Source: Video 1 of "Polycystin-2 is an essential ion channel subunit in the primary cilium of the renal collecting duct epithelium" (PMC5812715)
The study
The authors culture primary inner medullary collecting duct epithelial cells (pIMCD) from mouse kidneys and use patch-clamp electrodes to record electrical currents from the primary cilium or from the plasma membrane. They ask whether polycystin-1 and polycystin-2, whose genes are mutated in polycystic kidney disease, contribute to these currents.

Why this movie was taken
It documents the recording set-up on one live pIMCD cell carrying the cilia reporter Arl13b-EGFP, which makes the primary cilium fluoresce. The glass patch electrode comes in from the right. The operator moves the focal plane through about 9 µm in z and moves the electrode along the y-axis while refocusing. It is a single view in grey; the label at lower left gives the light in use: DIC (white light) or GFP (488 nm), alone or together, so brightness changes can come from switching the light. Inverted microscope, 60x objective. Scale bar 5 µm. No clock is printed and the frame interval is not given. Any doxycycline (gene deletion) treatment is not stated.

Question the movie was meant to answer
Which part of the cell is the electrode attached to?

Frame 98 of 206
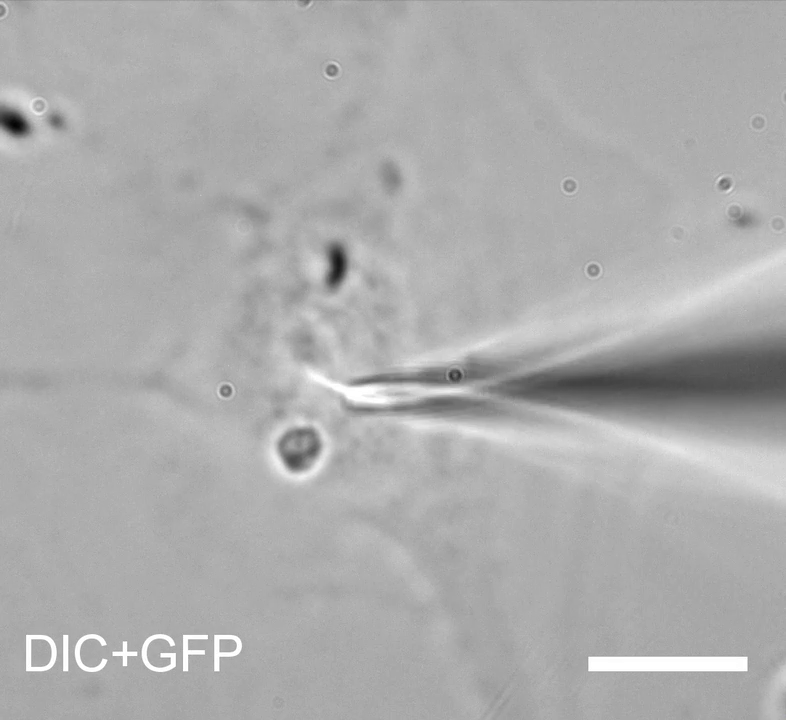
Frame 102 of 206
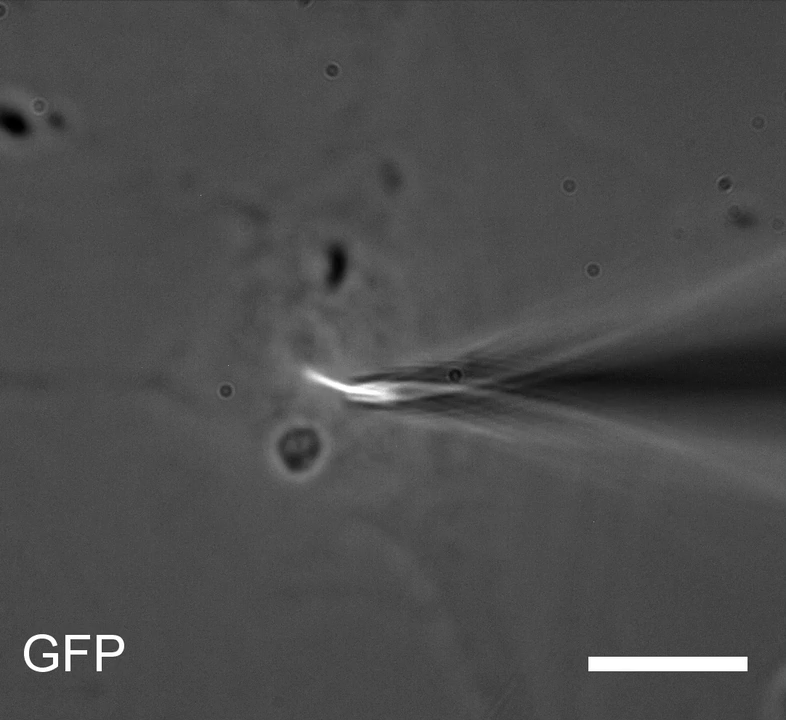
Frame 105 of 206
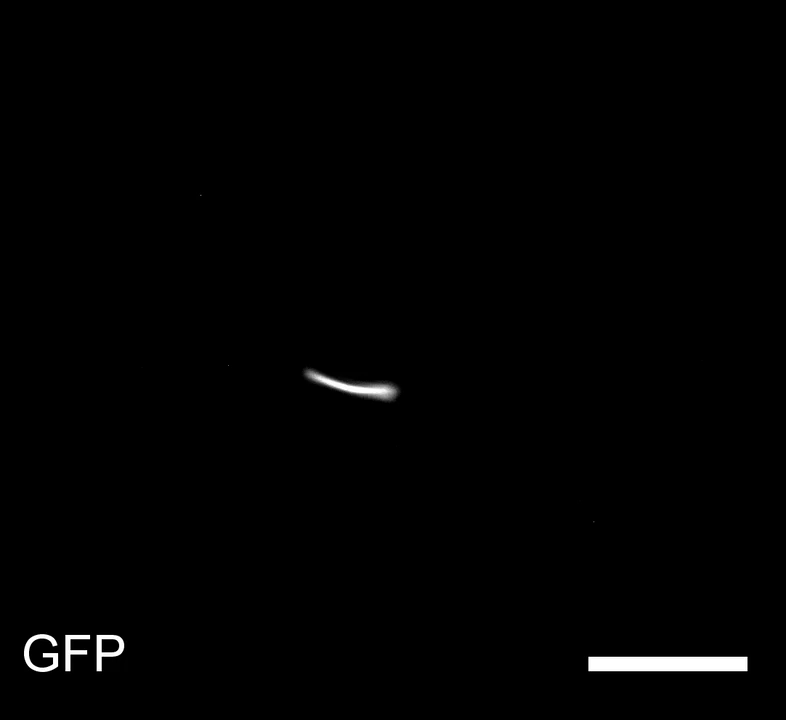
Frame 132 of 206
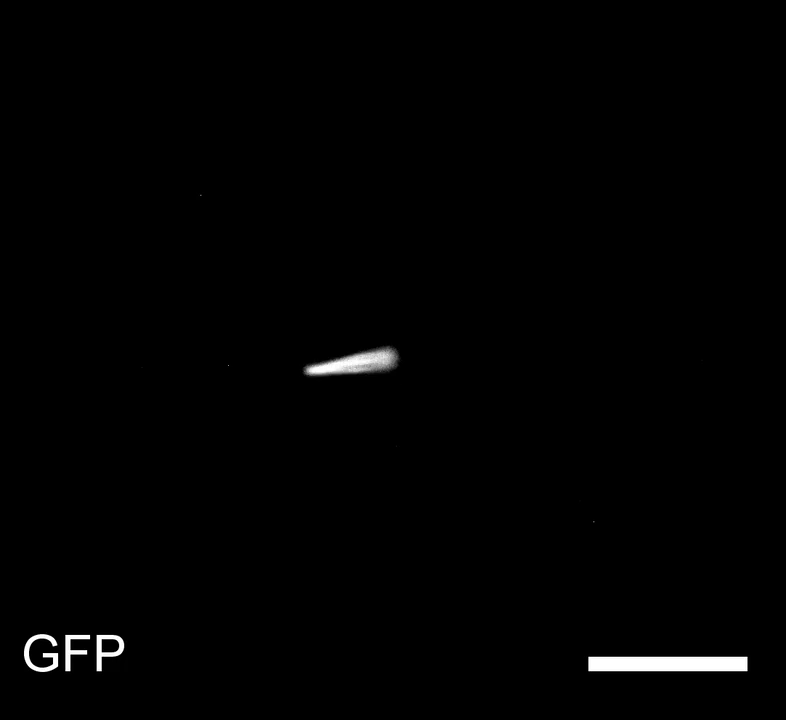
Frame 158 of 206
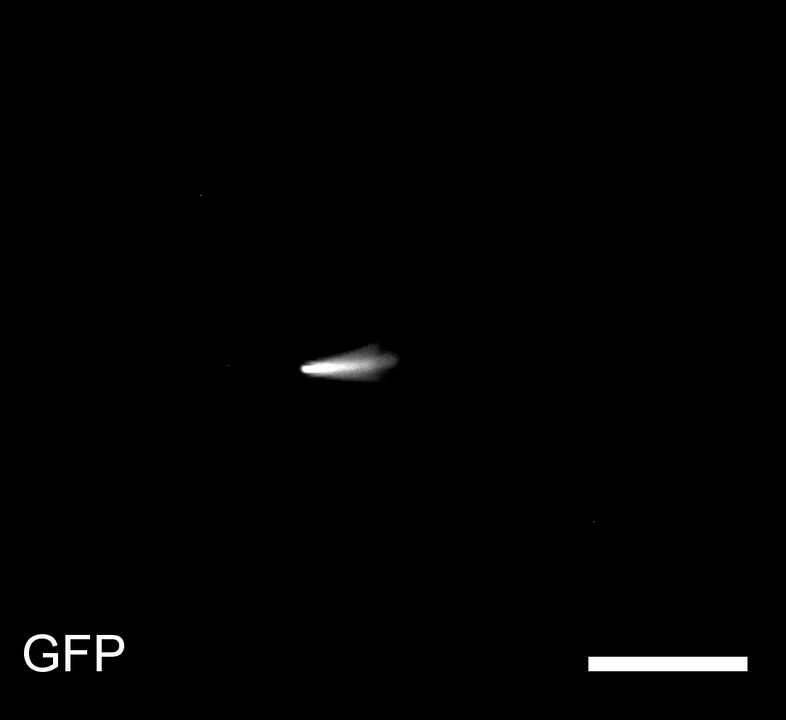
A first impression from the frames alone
The captured part slides out and back in reversibly, with no visible net loss over repeated swings. Seen: the outer end draws back toward the cell by about 0.25 µm at the large deflections on either side (frames 127 and 139-145). Whenever the rod is near straight it is back at nearly the same distance along the electrode axis (frames 116, 132, 158, 162). Total length stays near 3 µm. Geometry: a rod of fixed length, pivoting at the base and passing through a rim fixed along the axis, must expose more of itself when steep, by about the observed amount. Inference: the membrane end itself moves, so the membrane sleeve is not simply stuck to the glass while the axoneme slides within it. The area of ciliary membrane in electrical contact with the electrode could change with deflection. Limits: the rim is dark in these frames and focus also changes.

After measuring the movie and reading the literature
Caught cilium end draws back when swung sideways
In the one kidney-cell cilium filmed in an electrode, the fluorescent captured end drew back toward the cell by about a quarter of a micrometre on each of two sideways swings and came back after the only swing where return can be judged; whether it slid along the glass is likely but untested, because the glass rim was invisible at those moments.

A cilium held at its tip by a glass electrode should, if it cannot stretch, pull partly out of the glass when the electrode swings sideways. The deciding tests are missing: rim and tip were never visible together through a swing in this movie, and no electrical record accompanies it.

What is seen, in one cilium, is recession of the captured end on two of two swings. The half-height end lies at x = 393-395 px in frames 105-113, at 386.6 px at the downward extreme (124), at 393.3 px near straight again (132), and at 386.6 px at the upward extreme (139): 0.26 µm from frame 113, or 0.23 µm from the mean near-straight position. It stays at 0.20-0.25 µm under five edge definitions, and added blur shifts the end by less than half a pixel. In-plane blur is thus excluded; tilt and refraction are not.

Return is supported after one of two swings. From frame 150 the image fans and the base shifts; frames 158 and 162 lie short of the start except at their dim edge. A free cilium in Video 2 fans similarly with focus. 'No net loss over repeated swings' is therefore not shown.

The cause is inferred. A tilted fixed-length rod sliding through a fixed rim predicts left-out frames to 0.050-0.056 µm, better than a tip stuck to glass on a straight path (0.098-0.125 µm). But an arbitrary quadratic, such as an arcing electrode might produce, does equally well. The sliding fit also needs an unmeasured 2-2.7 µm height difference. Taking the bend as a rough rim marker, slip is about 0.3 µm on the upward swing but only about 0.1 µm on the downward one. In favour, a stuck tip would need 0.59 µm of extra projected length at frame 139, and 0.24 µm is seen; and in white light the lowered electrode had not moved toward the cell. I put sliding at about 55%.

That the membrane end moves, rather than an axoneme inside a stuck sleeve, holds only if sliding is real, because Arl13b-EGFP marks ciliary membrane (established knowledge) and the axoneme is unlabelled. Altered sealed area is untested.

The paper uses the movie to locate the seal; the passages and figures examined report no sliding. The nearest paper opened draws whole cilia into pipettes by suction before sealing. The remainder is a small, single-cilium effect near the optical limit that simple rod geometry largely expects.

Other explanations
1. Tilt, focus depth or refraction in the glass makes the end seem to recede: about 25%. For: focus changes; Video 2 shows focus alone can move an apparent end far more; frames 150-169 are dominated by it. Against: recession survives every edge definition and blur matching, and the base end is stable through 143.
2. Electrode, with the tip stuck in it, moves along a curved path toward the cell on both swings: about 15%. For: rim unseen; a free quadratic fits as well as sliding; the bend moves 3-4 px toward the cell on the downward swing. Against: a straight oblique axis fails; DIC shows no movement toward the cell when lowered; on the upward swing the bend moves away from the cell while the tip moves toward it.
3. Tip stuck to glass and exposed membrane stretches: about 5%. Arc gain is about 40% of the glued prediction, and foreshortening could supply that gain.

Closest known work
Nearest: PMC3539729 (Kleene and Kleene 2012; passages opened). Same: a cilium travels axially inside a pipette, and once inside it moves with the pipette tip. Differs: driven by suction, before the seal near the base; no cyclic deflection or measured return. What is left as new is only the deflection-linked withdrawal and single return of a tip-held cilium.
PMC4714969 (passages opened): bulging tip of a motile cilium patched. Differs: no sliding in passages read.
PMC11291729 (passages opened): ARL13B-GFP cilium sealed to an electrode. Differs: no deflection found.
PMC7105448 (passages opened): treats cilia as inextensible, with basal motion. Differs: optical trap, no glass sleeve.
PMC3555858 (not opened; abstract): bending, rigid rotation and kinked shapes under flow. Differs: no capture.
Creep of membrane patches along glass is a lead from general knowledge; searches gave no paper that I opened to test it.

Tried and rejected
Threshold-only tip tracking: depends on blur, and the a check crop cut off upward frames. Two-segment bend fit: usable only in bent frames. Darkness-threshold rim detection: fell before the visible rim, not used; template matching used instead, with its static control failing in some defocused frames. Flat rod: poor fit. Model fit as proof of sliding: rejected, since a free quadratic does equally well. Fans in 150-169 as movement of the cilium: not accepted.

